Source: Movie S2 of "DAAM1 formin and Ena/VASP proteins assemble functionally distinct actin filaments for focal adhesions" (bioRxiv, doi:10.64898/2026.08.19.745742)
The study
The authors ask how different kinds of actin filaments, marked by α-actinin or by particular tropomyosin isoforms, are assembled in human U2OS osteosarcoma cells. They deplete actin-assembly proteins, or anchor them artificially on mitochondria, and look at what is found there.

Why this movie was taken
It is a live view of the mitochondrial-anchoring assay. A U2OS cell expresses mito-DAAM1, the constitutively active C-terminal part of the formin DAAM1 (FH1-FH2-DAD) fused to a TOMM20 peptide that anchors it on the outer mitochondrial membrane, and to mEGFP. It also expresses the tropomyosin isoform Tpm3.2 tagged with miRFP670. Actin itself has no label listed. Left: mito-DAAM1; middle: Tpm3.2 (both inverted grey, darker means more signal); right: merge, DAAM1 red, Tpm3.2 blue. Airyscan microscopy, 1 s per frame, played at 8 frames per second (8× real time). Scale bar 10 µm. The file may repeat the same sequence.

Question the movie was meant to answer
How is Tpm3.2 distributed relative to the mito-DAAM1 signal over time?

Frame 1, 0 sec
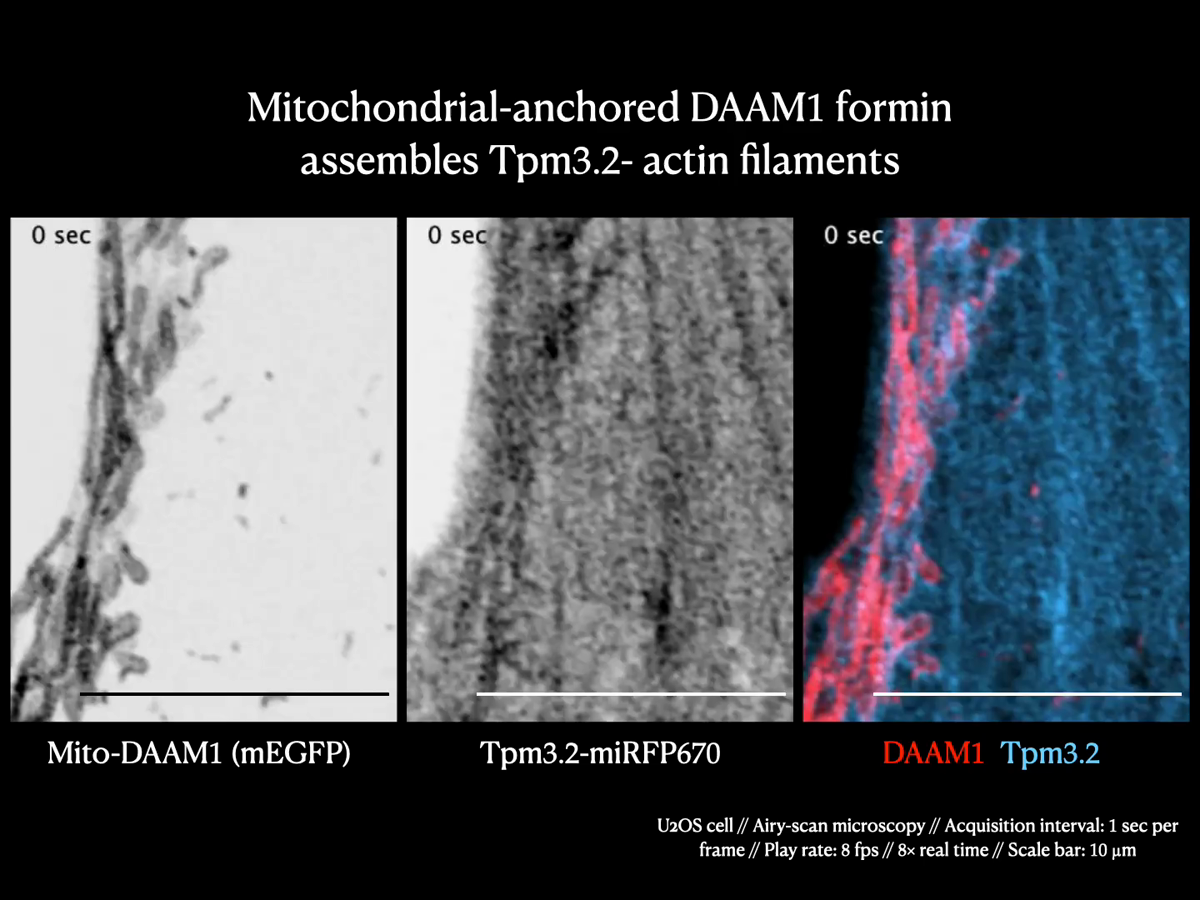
Formins build unbranched actin filaments: the FH2 dimer stays on the growing barbed end while FH1 feeds it profilin-actin. Tropomyosins such as Tpm3.2 then polymerise head to tail along the filament and influence which myosins and severing proteins can act on it. This DAAM1 fragment lacks the N-terminal half that normally holds the formin inactive, and its TOMM20 anchor moves it to the outer mitochondrial membrane. The assay therefore asks whether filaments made at this unusual site acquire Tpm3.2; because actin is unlabelled, Tpm3.2 is only an indirect readout.

The assay is already under way at 0 s, since the construct was expressed beforehand. Mito-DAAM1 outlines elongated mitochondria packed lengthwise along the cell margin, some with blunt ends projecting inward, while only small fragments lie deeper in the cell. Crowding of this kind could come from actin linking the mitochondria, but one frame cannot show that. Tpm3.2 fills the cytoplasm diffusely, decorates long parallel bundles, probably stress fibres, and is moderately enriched around the mitochondrial band, with a dense patch beside its upper part. Another strong patch sits on an interior bundle away from the main mitochondrial cluster, so the cell's own actin network also holds Tpm3.2, and local enrichment alone does not prove assembly by DAAM1.

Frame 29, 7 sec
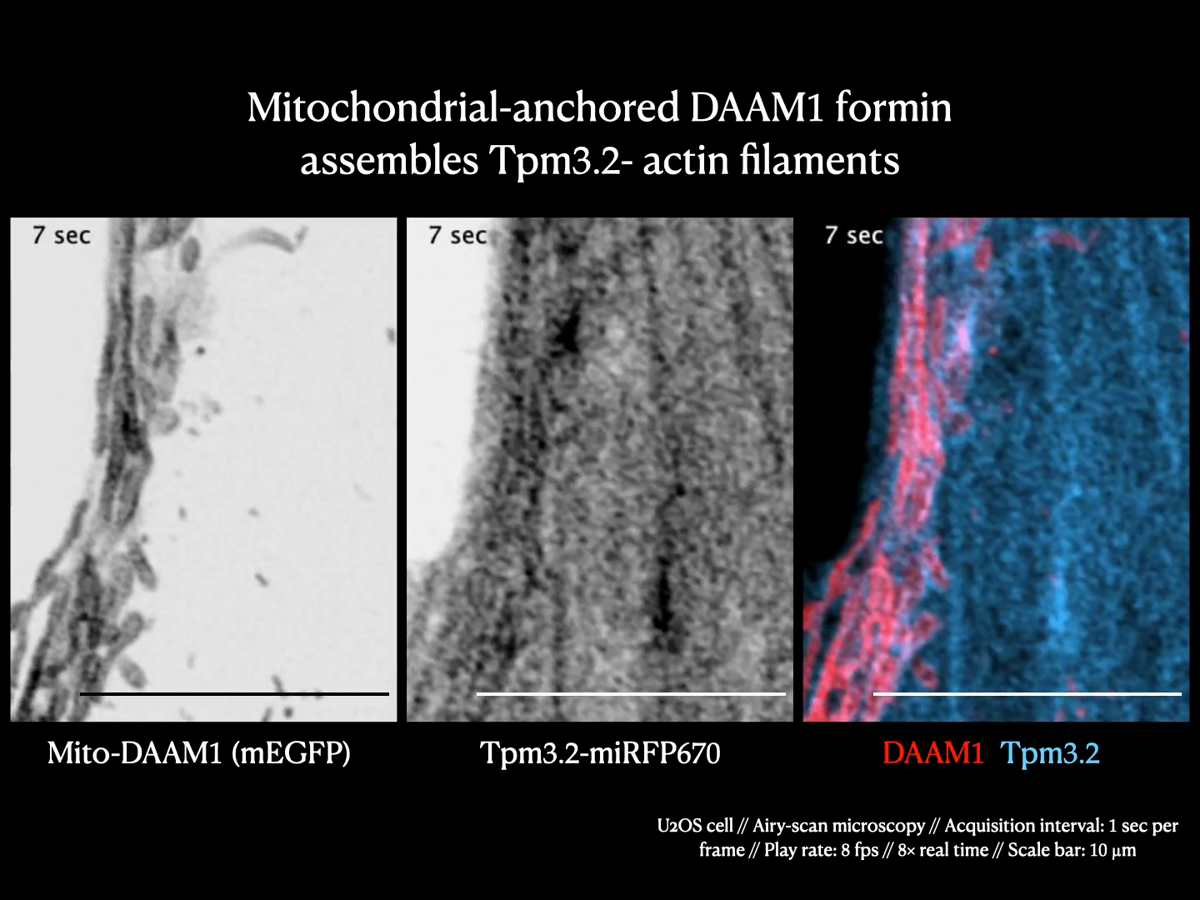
Over these 7 s the Tpm3.2-bearing structures reorganise slightly, without Tpm3.2 spreading along the whole mito-DAAM1 surface. The patch beside the upper mitochondria becomes more compact by 6–7 s and overlaps mitochondria and a faint DAAM1 haze, probably out-of-focus mitochondria. Its peak level relative to nearby cytoplasm hardly changes, so filaments may be rearranging there without a net gain of Tpm3.2, perhaps gathered by myosin II, which Tpm3.2 is known to favour on actin. However, the interior patch away from the cluster also sharpens into a longer streak, so a small focus change or general network dynamics could explain both; the change is not specific to DAAM1.

The cell edge is already retracting, by about 0.3 µm, and carries the mitochondrial band with it. The mitochondria stay crowded but shift within the band: the bundle thins above the lower group, and a long, curved mitochondrion comes into view near the top, extending inward. The small fragments appear and vanish deeper in the cell, through movement or leaving focus. Whether filaments tether or pull the mitochondria remains unproven without labelled actin.

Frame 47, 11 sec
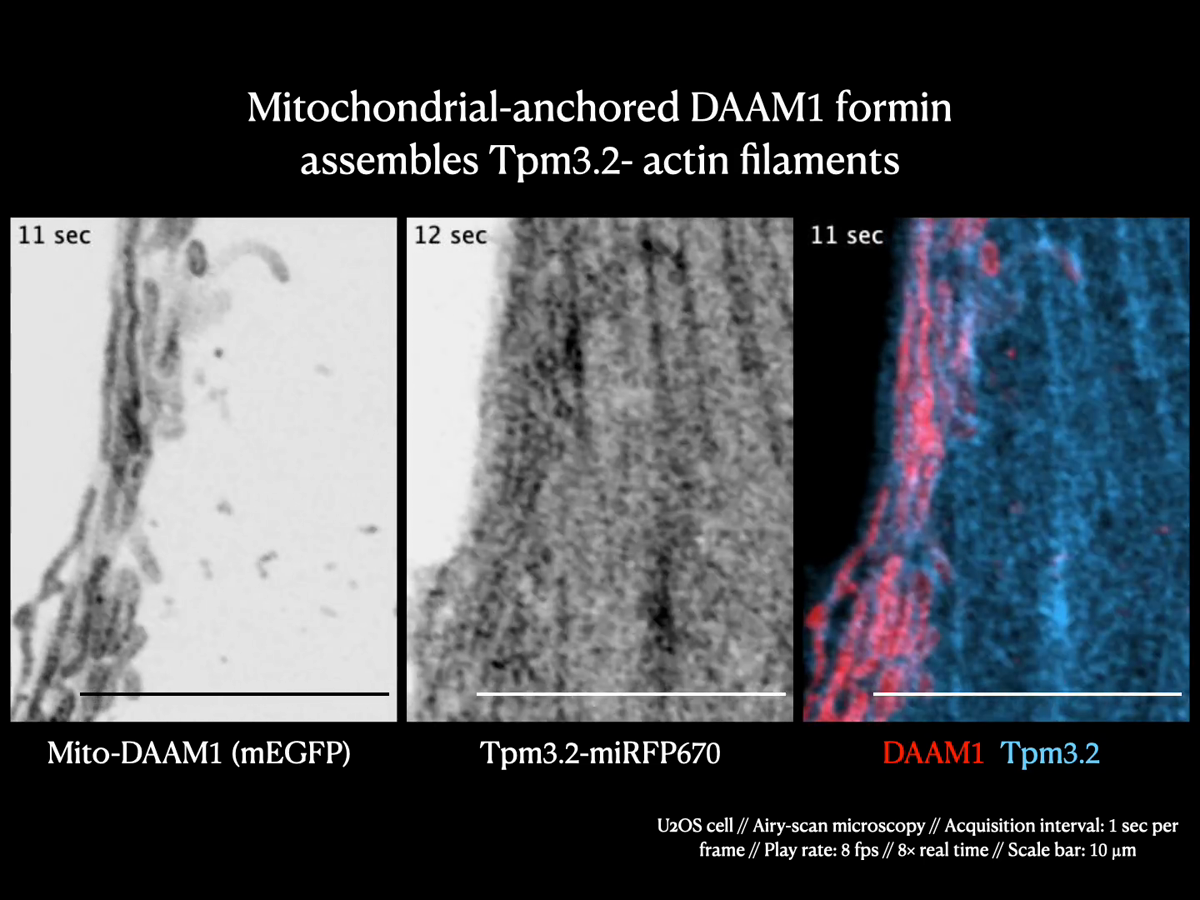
Tpm3.2-bearing structures keep remodelling within seconds, and the clearest new association is on a mitochondrion outside the packed band. The long, curved mitochondrion near the top hooks over, its free end swinging back into the cell, and from about 9 s a short Tpm3.2 arc lies along part of it. This would fit Tpm3.2-decorated filaments forming on the DAAM1-bearing surface, perhaps helping to bend it. However, a Tpm3.2 bundle passes through the same spot, so the mitochondrion could instead be contacting existing filaments. The panel clocks also differ by up to a second, which limits exact matching of a moving organelle.

The dense Tpm3.2 patch beside the upper mitochondria draws out into a thinner streak by 10–12 s. Both channels dim across the band over these seconds, and relative to nearby cytoplasm the patch does not lose Tpm3.2, so this is realignment rather than loss of filaments. Its earlier compaction was transient, which weakens the idea of sustained myosin-driven gathering. The interior streak persists, while most mitochondria stay crowded at the margin.

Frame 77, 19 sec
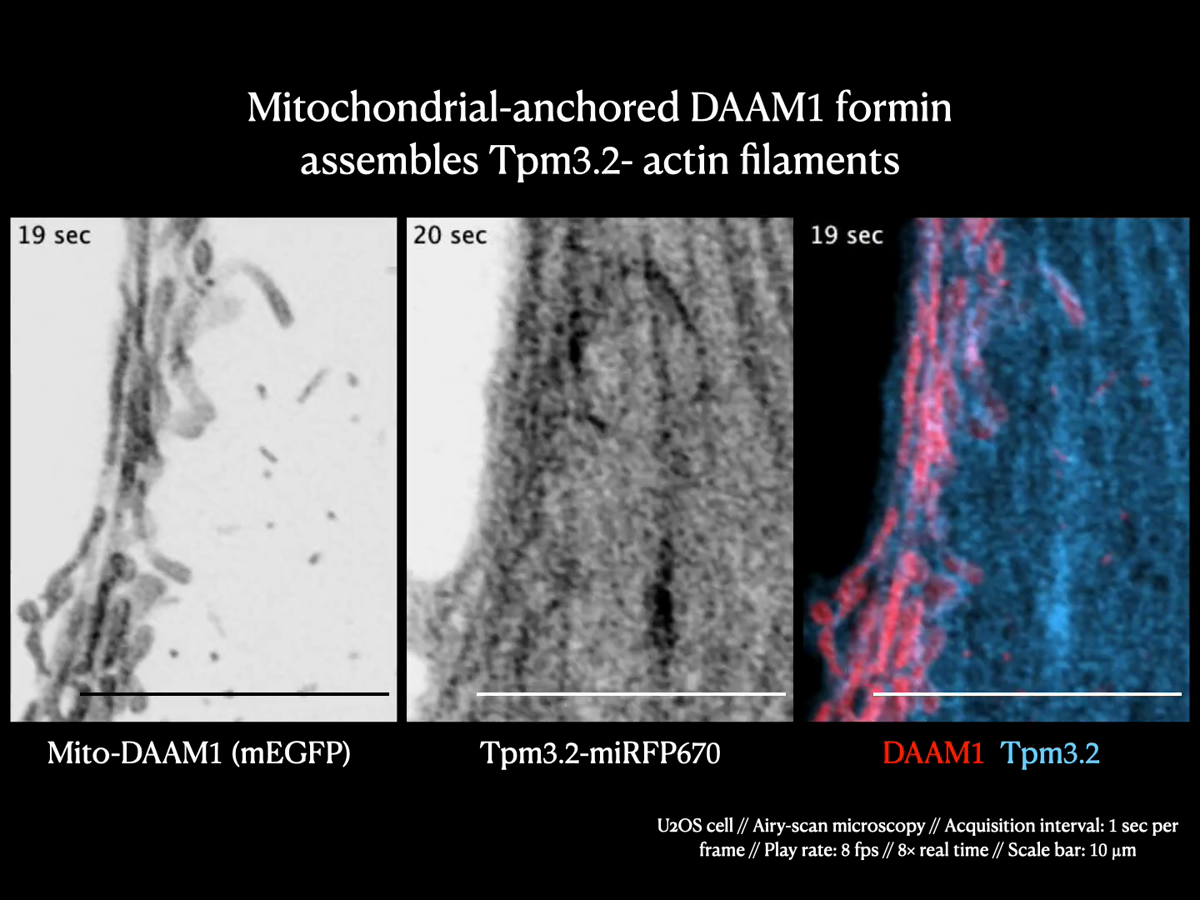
Tpm3.2 now follows the shape of the hooked mitochondrion, which strengthens the case for tropomyosin-coated filaments on its DAAM1-bearing surface. From 13 to 17 s the short arc lengthens to trace much of the bend. As the free end pushes further into the cell, the Tpm3.2 signal becomes an oblique line along that limb by 19–20 s, although the last 0.5–1 µm at the DAAM1-rich tip stays weakly marked. This line crosses the direction of the stress fibres, so chance overlap with an existing bundle is less likely than I suggested earlier. The mitochondrion could still have captured and bent existing filaments.

A second, short Tpm3.2 streak emerges from about 16–17 s near a blunt mitochondrial end projecting inward from the band, and by 19 s a partial outline marks an oblique mitochondrion of the lower group. Coverage remains patchy, perhaps because anchored formins are not all making filaments, or because Tpm3.2 coats only some of them.

The patch beside the upper mitochondria shrinks after 14 s. Its stronger look at 13 s coincides with an abrupt brightening of both channels across much of the view, so it is not evidence of re-condensation. The interior streak persists without comparable mito-DAAM1, consistent with separate, endogenous actin assembly.

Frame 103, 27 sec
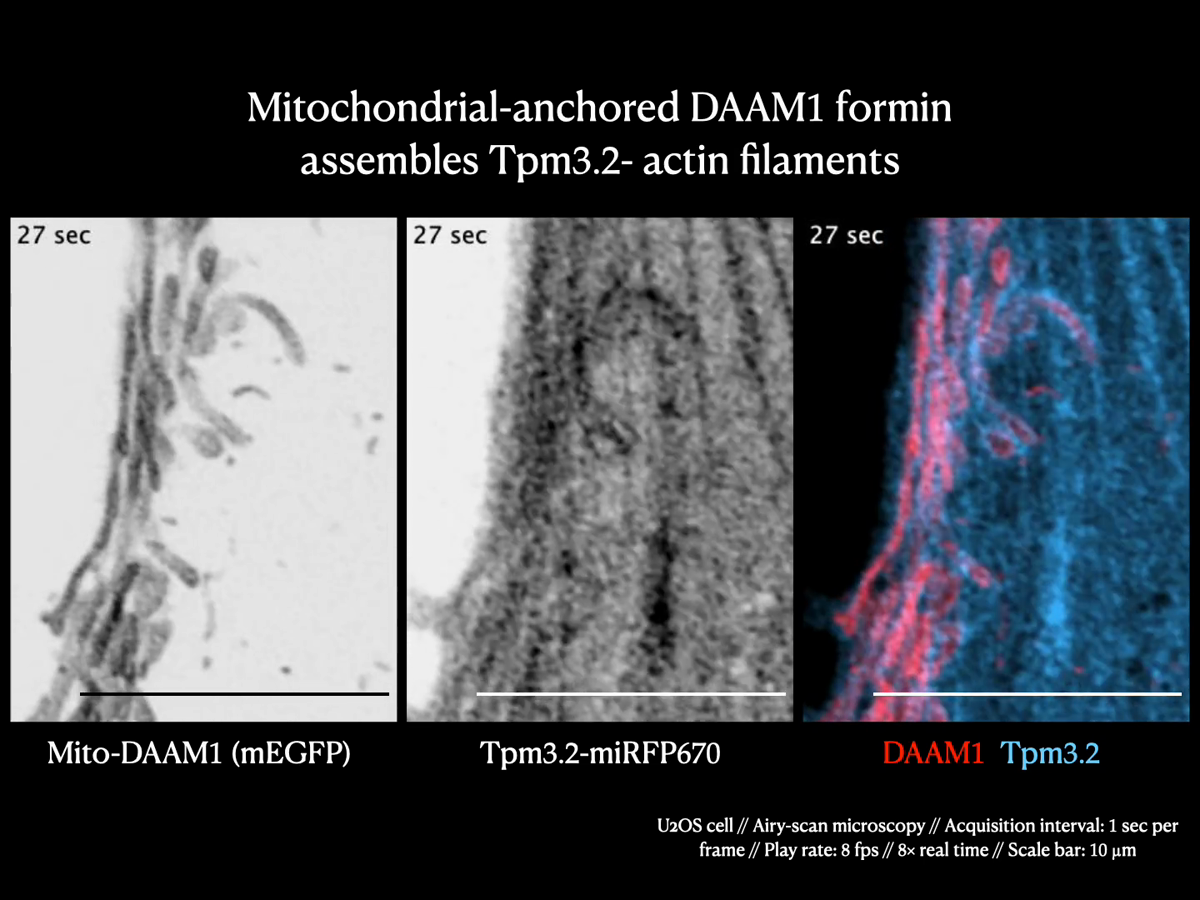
Tpm3.2-decorated filaments now appear to be associated with several mitochondrial surfaces. Tpm3.2 keeps following the hooked mitochondrion as it rounds into a broader arch, making a nearly continuous curve along much of it by 25–27 s. Following a moving organelle fits filaments held at its surface better than passing stress fibres, though captured filaments are still possible.

The patch beside the upper mitochondria now looks less like a separate network: from about 21 s it draws out along their curved inner flank. Below it, the inward-projecting blunt end resolves into a rounded and a slender mitochondrial end, between and along which Tpm3.2 lines appear by 24–27 s.

In the lower group, rich in DAAM1, only an oblique, inward-projecting mitochondrion shows a faint partial Tpm3.2 outline; the packed ones and the small DAAM1-bearing fragments show none, which argues against signal bleed-through. Anchored DAAM1 therefore does not predict Tpm3.2 level; local actin supply, filament turnover or competing tropomyosins might set it. The interior streak persists without matching DAAM1, again pointing to endogenous actin.

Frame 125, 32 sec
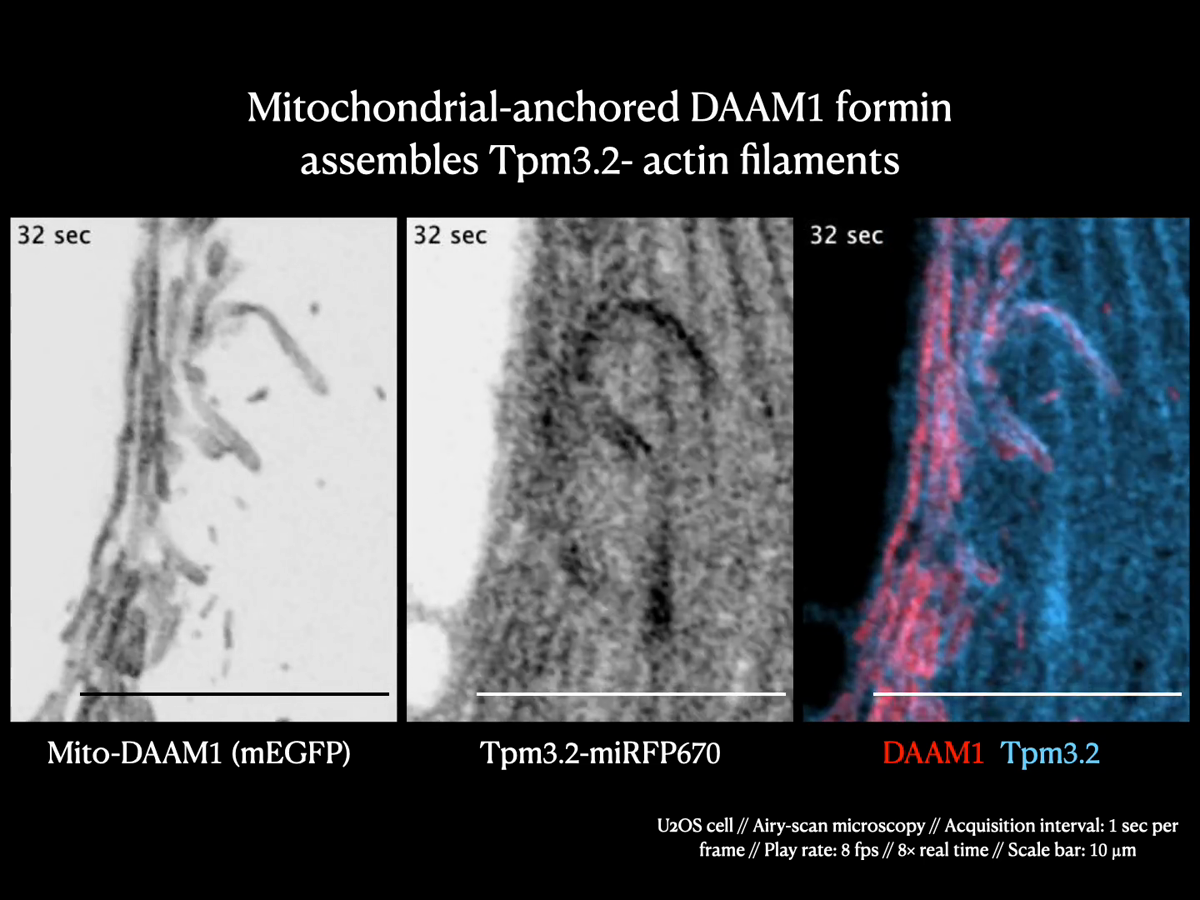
Tpm3.2-coated filaments now form their clearest sleeves yet on the inward-projecting mitochondria. On the arched one, the Tpm3.2 line strengthens and becomes continuous while the free limb straightens and its tip advances roughly 1.2 µm deeper into the cell, mostly between 28 and 30 s, with Tpm3.2 following almost to the tip. Mito-DAAM1 does not rise in parallel, so Tpm3.2 is probably loading onto new or existing filaments there, although better focus could add to the contrast. What drives the tip is unknown: actin forces or microtubule motors could.

The pair of mitochondrial ends below extends inward, and by 31 s Tpm3.2 lies as two parallel lines along it, as expected for filaments on outer surfaces. Such lines are hard to explain by passing stress fibres.

In the lower group, the Tpm3.2 outline on the inward-projecting mitochondrion becomes clearer from 28 s, as paired lines along it, while the packed ones stay largely unoutlined. Exposed mitochondria may have better access to actin and tropomyosin, or simply stand out better from surrounding signal.

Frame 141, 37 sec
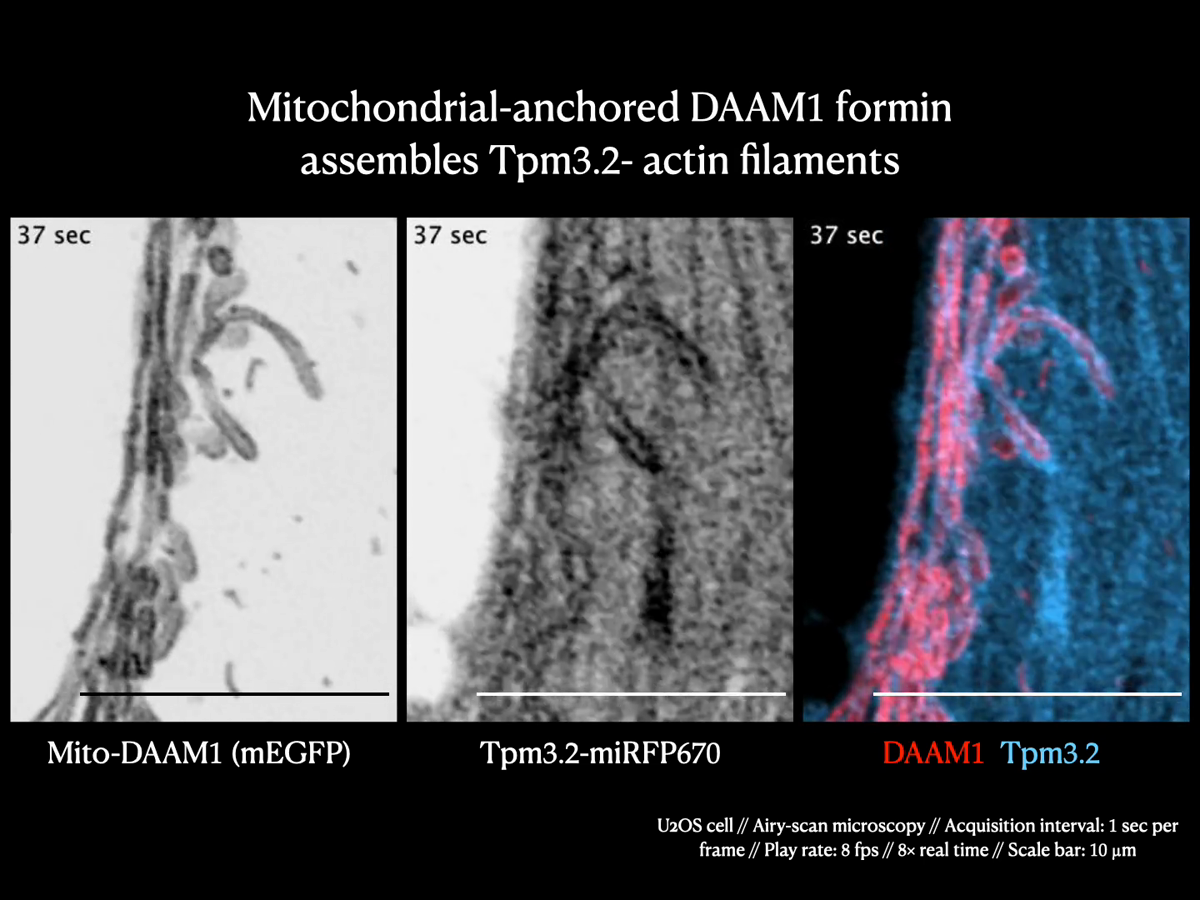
Tpm3.2-coated filaments persist on the two exposed upper mitochondria while these change shape. The arched one makes a short forward step at 34 s and then bends its free end back by about 0.6 µm, so its inward advance has stopped, and Tpm3.2 stays along its arch, partly as paired lines. In the pair below, the slender mitochondrion becomes separate from its rounded neighbour from about 34 s. Tpm3.2 follows the slender one from the band to its tip but barely marks the rounded one, although both carry DAAM1. The neighbours therefore seem to differ in filament assembly or retention, though the rounded one may be partly out of focus. Both channels brighten abruptly across most of the view at 34 s, so darker lines after that moment do not by themselves mean more filaments.

The slender tip now sits close above the interior Tpm3.2 streak. I should qualify my view of that streak as separate: its filaments might join those on the mitochondrion, although no link is resolved.

The lower projecting mitochondrion folds back against its packed group and its Tpm3.2 outline fades by 34–35 s. Filaments there were probably short-lived or left the focal plane.

